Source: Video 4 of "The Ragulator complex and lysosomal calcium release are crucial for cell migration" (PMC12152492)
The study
The authors examine how lysosomes, calcium release through the lysosomal channel TRPML1, and myosin IIA activity relate to immune cell migration, using human cell lines, mouse dendritic cells and mouse inflammation models.

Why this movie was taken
It is one of a set of four comparing drug treatments: DMSO (control), MLSA-1 (TRPML1 agonist), MLSI-3 (TRPML1 antagonist) and, here, blebbistatin (50 µM), a myosin II ATPase inhibitor. Wild-type mouse bone marrow-derived dendritic cells, treated with LPS, were embedded in a 3D type I collagen gel (1.5 mg/ml) in an ibidi µ-Slide Chemotaxis chamber, with CCL19 (5 µg/ml) on one side; which side is not stated. The drug was given for 2 h before and during filming. Single greyscale panel, apparently transmitted light; no fluorescent marker is mentioned for this movie. Images were taken at 1-min intervals on a confocal microscope; some file frames are repeats. No clock or scale bar is visible in the frames.

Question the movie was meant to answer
What shape do the cells take, and how do they move, in a collagen gel with CCL19 when myosin II is inhibited?

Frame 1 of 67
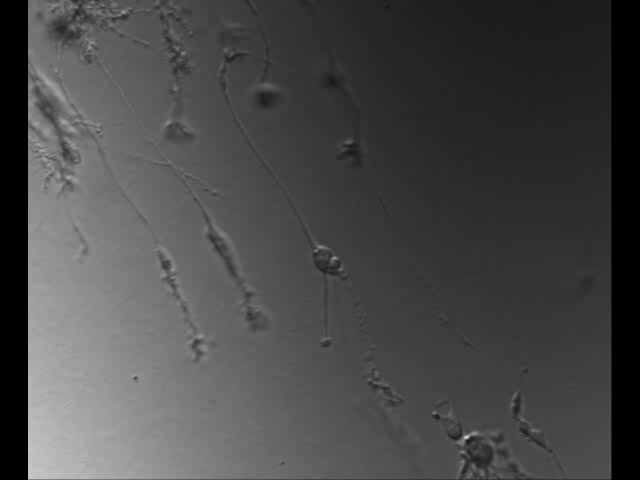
These are LPS-matured dendritic cells in a 3D collagen mesh, the kind of cell that carries antigen to lymph nodes. LPS raises their CCR7, the receptor for CCL19, and CCR7 signalling biases actin polymerisation toward the chemokine source. In 3D gels, such cells are known to move with little adhesion: actin pushes protrusions between fibres, while myosin II contracts the cortex, retracts the rear and helps squeeze the nucleus, the bulkiest organelle, through tight pores. Blebbistatin blocks the myosin ATPase but leaves actin polymerisation largely available, so the movie asks what protrusion can achieve without contraction.

After two hours in the drug, the cells are already extremely stretched. Several have a narrow body, probably holding the nucleus, strung on a process many body lengths long, with a knobbly or spread tip at the opposite end. One has a rounded body between a long smooth strand and a beaded one, plus a thin side branch ending in a knob. This fits fronts that advanced while rears failed to retract, though one frame cannot show which end leads. The long processes run roughly parallel, suggesting a shared cue, probably the CCL19 gradient, although aligned collagen could also guide them. Other cells blur because they lie at different gel depths.

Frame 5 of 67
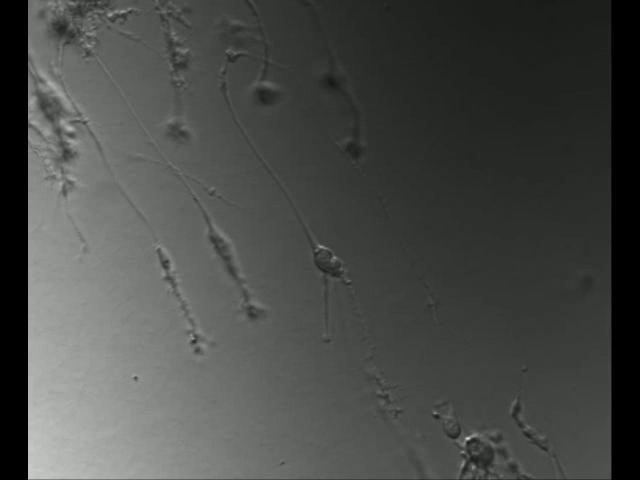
With myosin II inhibited, these dendritic cells keep remodelling their processes but do not move their bodies. Over these few minutes the stretched cells hold position, and their long smooth strands neither shorten nor slacken. Their knobbly tips change shape without clear net advance, two pulling back slightly. Meanwhile a slender process crossing one strand extends a fine filament beyond its bead, while a short branch near the crowded cells shortens. Actin polymerisation probably drives the growth. The shortening does not require myosin II: actin disassembly or membrane tension could produce it, as could residual motor activity.

The rounded body between two strands changes from two distinct lobes to a smoother, elongated form, and the beaded process ahead of it rearranges. Cytoplasm or the nucleus may be shifting locally, but the body has hardly travelled. This supports an uncoupling of protrusion from whole-cell movement, though the interval is short and only the DMSO movie can show how much is due to the drug.

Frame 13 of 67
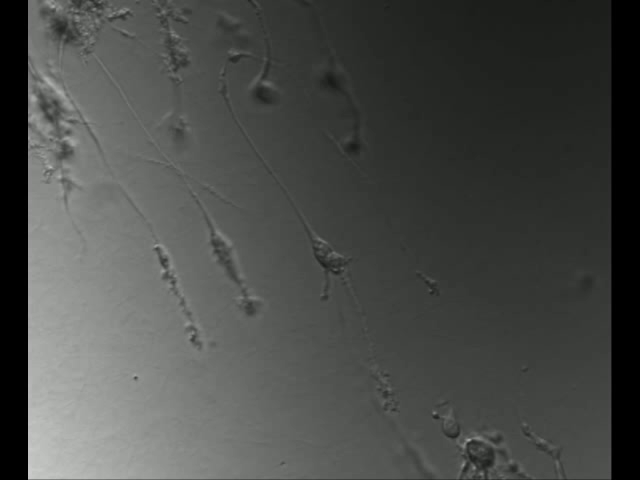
With myosin II inhibited, these dendritic cells can still withdraw peripheral branches fast, but this does not carry their bodies forward. The rounded cell loses about two-thirds of its thin side branch, half of it within the first minute, while its body stays put and sprouts a small spike. In that same minute the slender cell near the crowded group pulls in its swollen upper process, leaving a bead in place, perhaps on a residual tether. A distant thin process, lined up by faint segments with a blurred cell, also gathers into a compact, branched tip.

This strengthens the view that retraction as such is not abolished. Actin disassembly and membrane tension probably suffice for thin branches, although residual myosin activity remains possible. The long smooth strands barely change, so they are probably held by fibre entanglement or adhesion, or stiffened by microtubules, none of which is visible here. New fine spikes near one blurred tip suggest that actin assembly continues. Local growth and withdrawal thus reshape the cells without net travel.

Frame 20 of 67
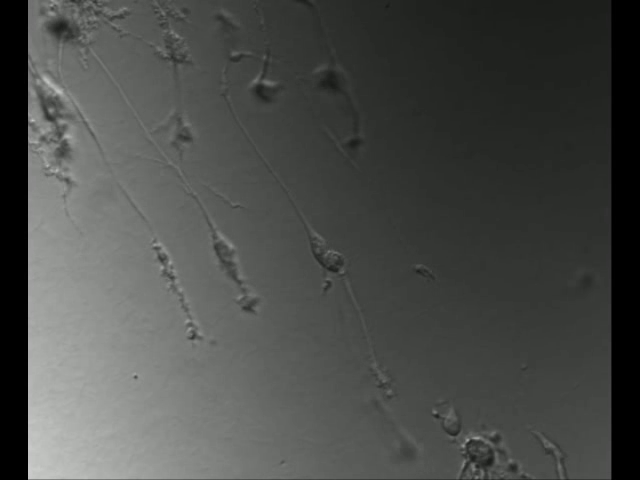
With myosin II inhibited, the dendritic cells rearrange their contents, shorten several protrusions and start new ones, yet their bodies do not travel. The rounded cell changes from a ruffled, angular body into two lobes, the larger one smooth and round at the end facing its beaded process; at the start of filming the larger lobe sat at the opposite end. This lobe may hold the nucleus, shifted locally within the cell, but without a nuclear marker that is a guess. The beaded process becomes a more continuous strand while its knobbly tip shrinks back slightly, and the side branch dwindles to a small knob. A shift in focus could explain part of the smoother look.

The small branched cell beside the strands meanwhile pushes out a side arm that almost reaches the neighbouring strand, and a second thin process points down toward it. The slender cell near the crowded group smooths its swollen upper process into a pointed stub and keeps withdrawing, and the remote tip rounds up. A cell in the upper group appears to extend a thin process to its neighbour. Actin turnover probably drives both growth and loss, while most long strands remain stretched, consistent with persistent failure to retract the main cell axis.

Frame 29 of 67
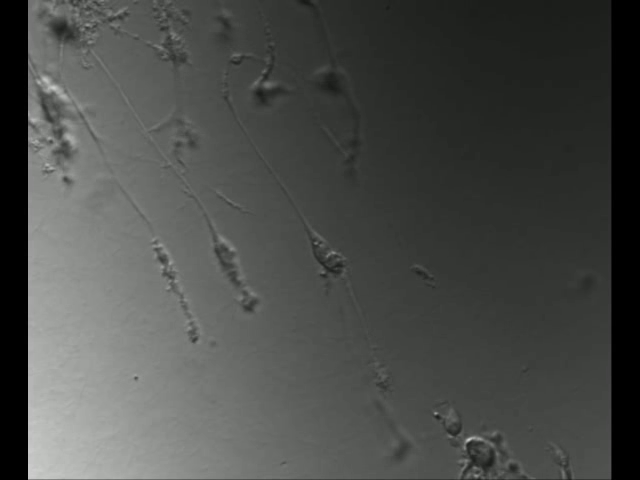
Without normal myosin II activity, the dendritic cells keep exploring with thin protrusions and losing them, while the bodies that can be followed stay in place. The dense cluster's long trailing filament disappears within about one minute, leaving a small bead. Collapse that fast suggests release of an attachment and recoil under membrane tension, although the filament could also have left the focal plane.

The small branched cell beside the strands does the opposite. Its side arm meets one strand early and stays against it, and it sends a process down to the same strand, while its own centre loosens into several lobes. It may be using its neighbour as a support, but contact here could be only overlap in depth. The slender process that crossed this strand now shows a gap, with its outer piece straight and apparently separate, so it may have thinned or broken.

The rounded cell blurs the boundary between its lobes and its side branch is nearly absorbed. Its bulk remains at the end facing the lower process, so the internal shift persists, but the cell as a whole has not travelled. The slender cell near the crowded group keeps shortening toward the field edge, so one thick process does retract, slowly. The other long main strands again fail to shorten.

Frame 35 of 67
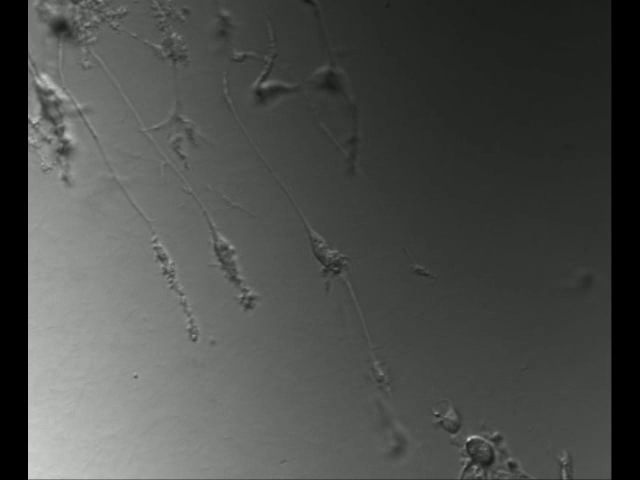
With myosin II inhibited, a long strand on one dendritic cell seems to lose contact at its far end, yet it does not recoil toward the body. The rounded cell's upper strand reached a knob linked to a neighbour. Late in the interval, a gap opens there and the strand ends in a blunt, slightly swollen tip, while the rest stays straight and the body stays put. If the contact really broke, pulling on that knob was not what kept the strand extended. Attachment along its length, entanglement or internal stiffness is more likely, although a small focus shift could hide a thin link.

The slender cell near the crowded group behaves differently: its thick end rounds up and draws further toward the field edge, so some main processes can withdraw. Actin-driven exploration probably continues elsewhere. The remote tip shrinks but puts out hair-like filaments, fine side spikes appear along the strands, and the blurred neighbour's pointed arm nears the next cell. The supposedly broken outer piece thins into a spiky filament, so my earlier suggestion of a break is uncertain. The rounded cell becomes more ruffled, and the process below it looks smoother and more continuous, without any forward step.

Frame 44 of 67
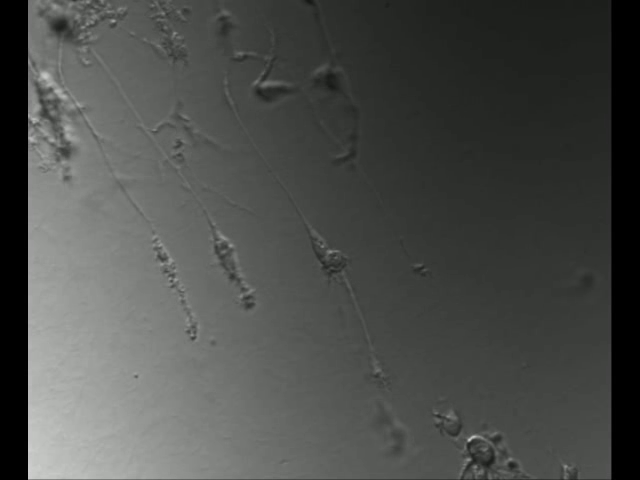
With myosin II inhibited, the dendritic cells keep trading one fine branch for another, and no followed cell body advances. The small branched cell coils its curved lower process into a compact beaded clump within about two minutes, while a thin arm lengthens away from the neighbouring strand and the arm against that strand kinks. Branch-by-branch actin assembly and disassembly could explain this. The rounded cell loses the remnant of its side branch and bulges locally, but its body does not move.

The slender filament near it looks continuous again almost back to the strand it crossed, so it had probably thinned or left focus rather than broken. The remote tip probably belongs to the blurred neighbour, because faint filament segments line up more clearly between them, suggesting a very long, thin tether with a remodelling end, although part of it is unseen.

The rounded cell's upper strand still ends short of the knob, with its swollen end unmoved. The gap therefore lasts for several minutes and the strand still does not recoil, which favours support along its length, although a thin link out of focus cannot be excluded. The slender cell near the crowded group has almost withdrawn out of view.

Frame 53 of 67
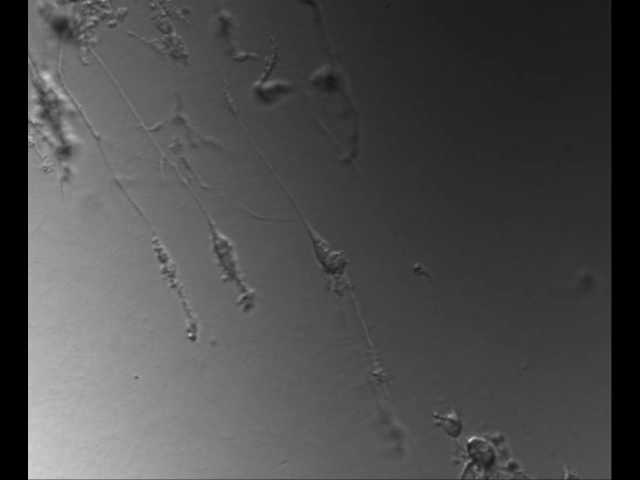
With myosin II inhibited, the dendritic cells still build new branches within minutes, but that growth does not pull their bodies forward. The small branched cell's compact clump reopens and extends a process along the neighbouring strand, while the fine hook already present on that strand's far side splits into prongs. Actin polymerisation probably drives this, with the strand perhaps serving as a track, although overlap in depth could mimic contact.

The slender outer filament advances at one end over about three minutes until it meets or overlaps the rounded cell's upper strand, while its other end fades by a similar distance. Front growth with rear loss could make a process, or even a detached fragment, creep without its cell body. Its fading end had pointed back to the branched cell's new process, so it may have been a branch of that cell; an unseen link or a tilt out of focus remains possible.

The rounded cell grows a spiky fringe beside its lower process, which turns thinner and beaded, yet its body stays put. On its upper strand, the swollen end portion slides some way toward the body while the part beyond it thins and fades. The free end may thus be draining slowly into the strand, a gradual withdrawal rather than a recoil.

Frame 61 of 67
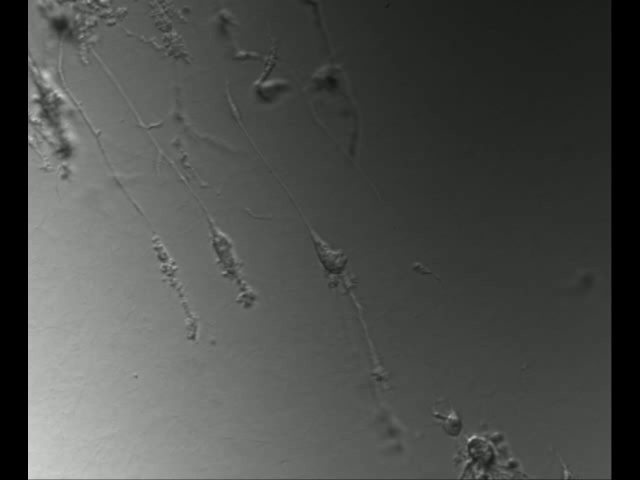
With myosin II inhibited, the dendritic cells now withdraw much of their recent outgrowth, while their bodies stay put. The slender outer filament keeps its reach to the rounded cell's strand at first, then loses that end late in the interval, and its opposite end does not advance. This weakens my suggestion of a creeping fragment: the filament seems to extend and shorten with little net travel. Actin disassembly under membrane tension could explain the loss, though residual myosin activity or tilting out of focus remains possible.

The rounded cell folds its spiky fringe into a few knobs and smooths into a teardrop, while its lower process becomes more continuous. It had ruffled and smoothed before without travelling, so this looks like another reversible shape change. The blurred neighbour's hooked foot thins away and its presumed tether fades toward the remote tip, which lengthens slightly. A small spike on another strand shows that outgrowth continues, but the long main axes still show no recoil.

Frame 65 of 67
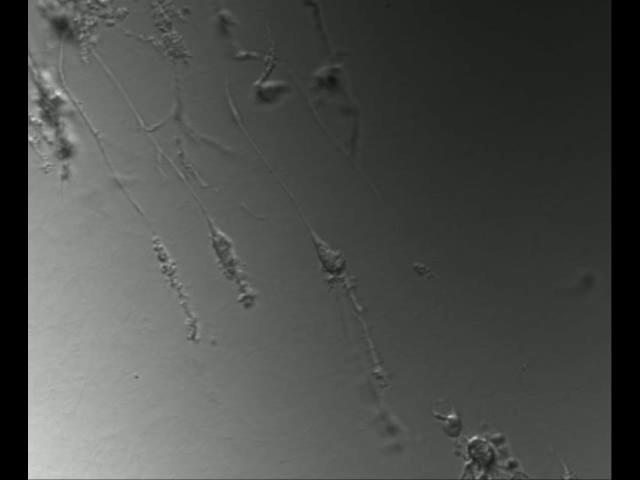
With myosin II inhibited, the dendritic cells keep turning over their finest branches to the end, and no followed body moves forward. The small branched cell's own side arm, which had lain against the long strand with a gap behind it, now runs in a continuous curve back to that cell's blurred upper process. The same arm had been continuous earlier, so its middle may have thinned and refilled, or merely left and re-entered focus; a new bridge between two cells is not needed.

The slender outer filament shortens at the end facing the rounded cell while its opposite end lengthens slightly. That reopens the possibility of creeping, now in reverse, which I had played down, although tilt in depth remains possible. The remote tip pulls in its fine tail and compacts.

The rounded cell briefly spreads the knobs beneath its body into spikes, and its lower process develops a kink, without any forward step. The long main axes stay stretched, so local remodelling remains uncoupled from whole-cell movement.

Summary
Mature dendritic cells in 3D gels are known to advance by actin-driven protrusion, while myosin II retracts the rear and helps push the nucleus through pores. With myosin II inhibited, these cells were already stretched into long, roughly parallel strands at frame 1, after 2 h in blebbistatin. The 67 file frames hold only 23 distinct images, about 22 min at one per minute. In that time the clearly followed bodies did not travel and most main strands stayed stretched.

Fine branches kept turning over. By frame 13, the rounded cell had lost about two-thirds of its side branch and the remote tip had pulled far back. By frame 20 the rounded cell's larger lobe had shifted within the body toward its lower process, where it stayed. By frame 23, the small branched cell had put an arm against a neighbouring strand. A slender filament reached the rounded cell's strand by frame 53 and had withdrawn by frame 65. The slender cell near the crowded group was an exception: its thick process withdrew steadily toward the field edge, so its body cannot be followed. Actin turnover probably drove the fine remodelling.

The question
With myosin II inhibited, the dendritic cells are very elongated, with narrow or rounded bodies, long smooth strands and knobbly or branched tips. They extend and withdraw thin processes but show little whole-cell movement. Frames 1, 35 and 65 show this best: the rounded cell and its two slender neighbours hold position with their strands still stretched.

The DMSO movie gives a contrast in shape: its clearest cell keeps a compact, ruffled body with a tail of about two body lengths, against some six for the rounded cell's upper strand here. That control cell advances four to five body widths in about 90 min and finally pulls its tail in. Yet it too covers less than half a body width in its slowest 20-odd minutes, its tail still extended. The extreme length is therefore firmer evidence for a drug effect than the lack of travel in so short a clip. Failed rear retraction remains an inference, because the stretching preceded filming and the gradient direction is unstated. In other work, blebbistatin slowed mature dendritic cells in collagen without stopping or disorienting them [PMC6474329]. Measuring chemotaxis here needs longer films and more tracked cells.

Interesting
1. Thin branches withdraw while most main strands persist (frames 1–35: side branch and remote tip). When the rounded cell's strand seemed to lose its far contact (frame 35), it did not recoil; its swollen end only crept toward the body (frames 44–59). Retraction may depend on strand thickness, adhesion or microtubules; in dendritic cells, microtubule loss in a protrusion is known to trigger actomyosin retraction [PMC7265309]. The contrast is clear; its cause is uncertain. Test: label actin and microtubules, add nocodazole or integrin blockers, and sever strands by laser to see whether they recoil.

2. The rounded cell's lower process switches between beaded and continuous (frames 1, 35, 53, 65). This could be membrane pearling under tension with a weakened cortex, or moving cytoplasm. I am moderately sure of the shape change, though focus contributes. Test: fast z-stacks with membrane and cytoplasmic dyes, and membrane-tension probes.

3. Processes meet neighbouring strands (frames 23–65), and one filament reaches a strand, then withdraws. Cells may use neighbours as tracks, or a detached fragment may creep; entanglement and fragmentation are known when dendritic cells lose coordinated retraction [PMC7265309]. I have low confidence, since depth overlap can mimic contact. Test: mix differently labelled cells, image in 3D with membrane and nuclear markers, and check continuity by photobleaching.

